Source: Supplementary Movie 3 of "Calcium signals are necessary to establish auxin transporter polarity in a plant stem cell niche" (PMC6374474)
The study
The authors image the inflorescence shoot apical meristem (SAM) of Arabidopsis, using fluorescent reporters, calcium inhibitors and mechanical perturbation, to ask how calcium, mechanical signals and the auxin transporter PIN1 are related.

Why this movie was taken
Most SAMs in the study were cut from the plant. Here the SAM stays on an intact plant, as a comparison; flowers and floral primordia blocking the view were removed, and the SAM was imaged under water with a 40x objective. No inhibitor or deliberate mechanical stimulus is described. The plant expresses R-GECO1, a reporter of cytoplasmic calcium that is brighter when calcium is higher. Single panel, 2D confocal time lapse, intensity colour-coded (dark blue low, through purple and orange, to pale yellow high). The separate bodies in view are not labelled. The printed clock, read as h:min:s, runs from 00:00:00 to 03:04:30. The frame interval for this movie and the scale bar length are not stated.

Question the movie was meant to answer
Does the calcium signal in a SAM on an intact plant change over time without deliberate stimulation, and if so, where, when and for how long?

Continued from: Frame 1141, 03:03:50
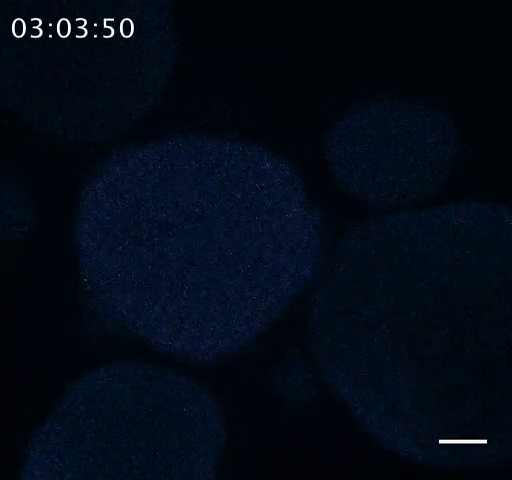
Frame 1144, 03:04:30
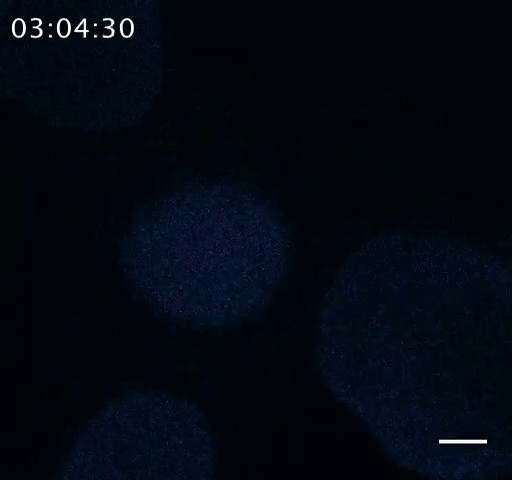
The movie ends with the meristem at rest, while an edge cell of the upper bud, on the side facing the dome, probably shows one more brief calcium rise. Its compact patch appears at 3:04:10 and is gone by 3:04:30, fitting channel opening quickly reversed by pumps. Its start is uncertain because the plane moved abruptly toward the tip between 3:03:50 and 3:04:10, narrowing the dome's section and removing the small neighbours, and a further small depth change could have hidden it.

The new section brings the tip's central cells back into view, and they are low. A slight inner graininess at 3:04:30 is too close to the noise to call a rise, so I cannot say whether one was starting. Missed activity during the deeper views also remains possible.

Overall, this intact meristem raised calcium without deliberate stimulation. Single cells flashed briefly through most of the movie. Groups rose for minutes between about 0:27 and 2:14, at first every 14 to 15 min and then more rarely and weakly, often starting centrally and spreading outward or across the dome. The trigger remains unknown, and dissection, immersion or stem movement could have contributed.

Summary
Plant cells keep cytoplasmic calcium low by pumping it into stores and the cell wall; channel opening briefly raises it, and R-GECO1 brightens. The presumed meristem began bright and settled within about 15 min. Its resting level then fell only slowly, so calcium recovery after dissection probably contributed to the fast early drop, with bleaching and depth acting throughout. Two kinds of activity followed. Single cells flashed through most of the movie, for example at 0:10:10, 0:19:05, 0:56:30, 1:44:50, 2:25:10, 2:39:05 and 2:43:20 (h:min:s), usually for under a minute and without recruiting neighbours. Groups rose for minutes, peaking near 0:31:30, 0:45:40, 1:00, 1:15:30, 1:33:30 with a second peak at 1:40, and 2:10, besides a faint rise near 1:59. The 0:45 rise crossed the dome as a wave in little more than a minute; those at 0:57 and 1:09 spread from centre to rim in about 2.5 and 5 min. Sustained entry relayed between neighbours, then cleared by pumps, probably explains them. After 2:14:30 no clear group rise was seen. Repeated shifts in optical depth complicate slow brightness changes and may have hidden events.

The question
Yes: calcium signal in this intact-plant meristem changes without deliberate stimulation. Single cells flash on the flanks or farther in, mostly for under a minute. Groups, often starting centrally, stay raised for roughly 5 to 12 min, with peaks every 14 to 15 min until 1:15 and longer gaps afterwards. At 0:33:50 a central group is active; at 1:45:45 the dome rests; at 2:34:05 one flank patch is bright; at 3:04:30 it is quiet again. The movie answers clearly that changes occur and when; where they begin is limited by a single plane that changes depth. In the study's companion movie of one excised meristem, rises recur about every 20 to 28 min for more than two hours without fading, so cutting the meristem is not needed for oscillation; with one meristem each, the difference in period and persistence is not established. Dissection, immersion, laser light or stem movement could still be triggers.

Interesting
1. Group rises travel by different routes: across the dome from the side facing the large bud (0:45), from centre to rim (0:57, 1:09), from new off-centre foci into a crescent (1:38), or not beyond the inner dome (2:09). Excitability may vary between cells and with time since the last rise, making relay conditional. Confidence is high for the 0:45 and 1:09 sequences, moderate for the cause. Rapid volumetric imaging with a ratiometric sensor, then plasmodesmata closure or channel inhibitors, would test this.

2. Group rises become rarer and weaker after about 1:15 and stop being visible after 2:14:30, while single dome cells still flash strongly. Loss of recruitment between cells, rather than loss of the reporter or of single-cell triggering, may be responsible, perhaps as the tissue adapts to water or recovers from dissection; depth may hide late events. Confidence is low to moderate, with one plant. Vary the recovery time and laser dose, refocus automatically, and compare several plants.

3. Some places fire repeatedly: one flank spot of the dome (0:07, 0:19, 0:25), and the large bud's surface facing the dome (for example 1:53:30, 2:00, 2:05:30, 2:15:30, 2:22:10, 2:41, 2:54). They may be local excitable sites, perhaps mechanically stressed or injured by dissection. Confidence is high for recurrence, low for cause. Track identified cells using a membrane marker, map stress or damage, and compare untouched buds.

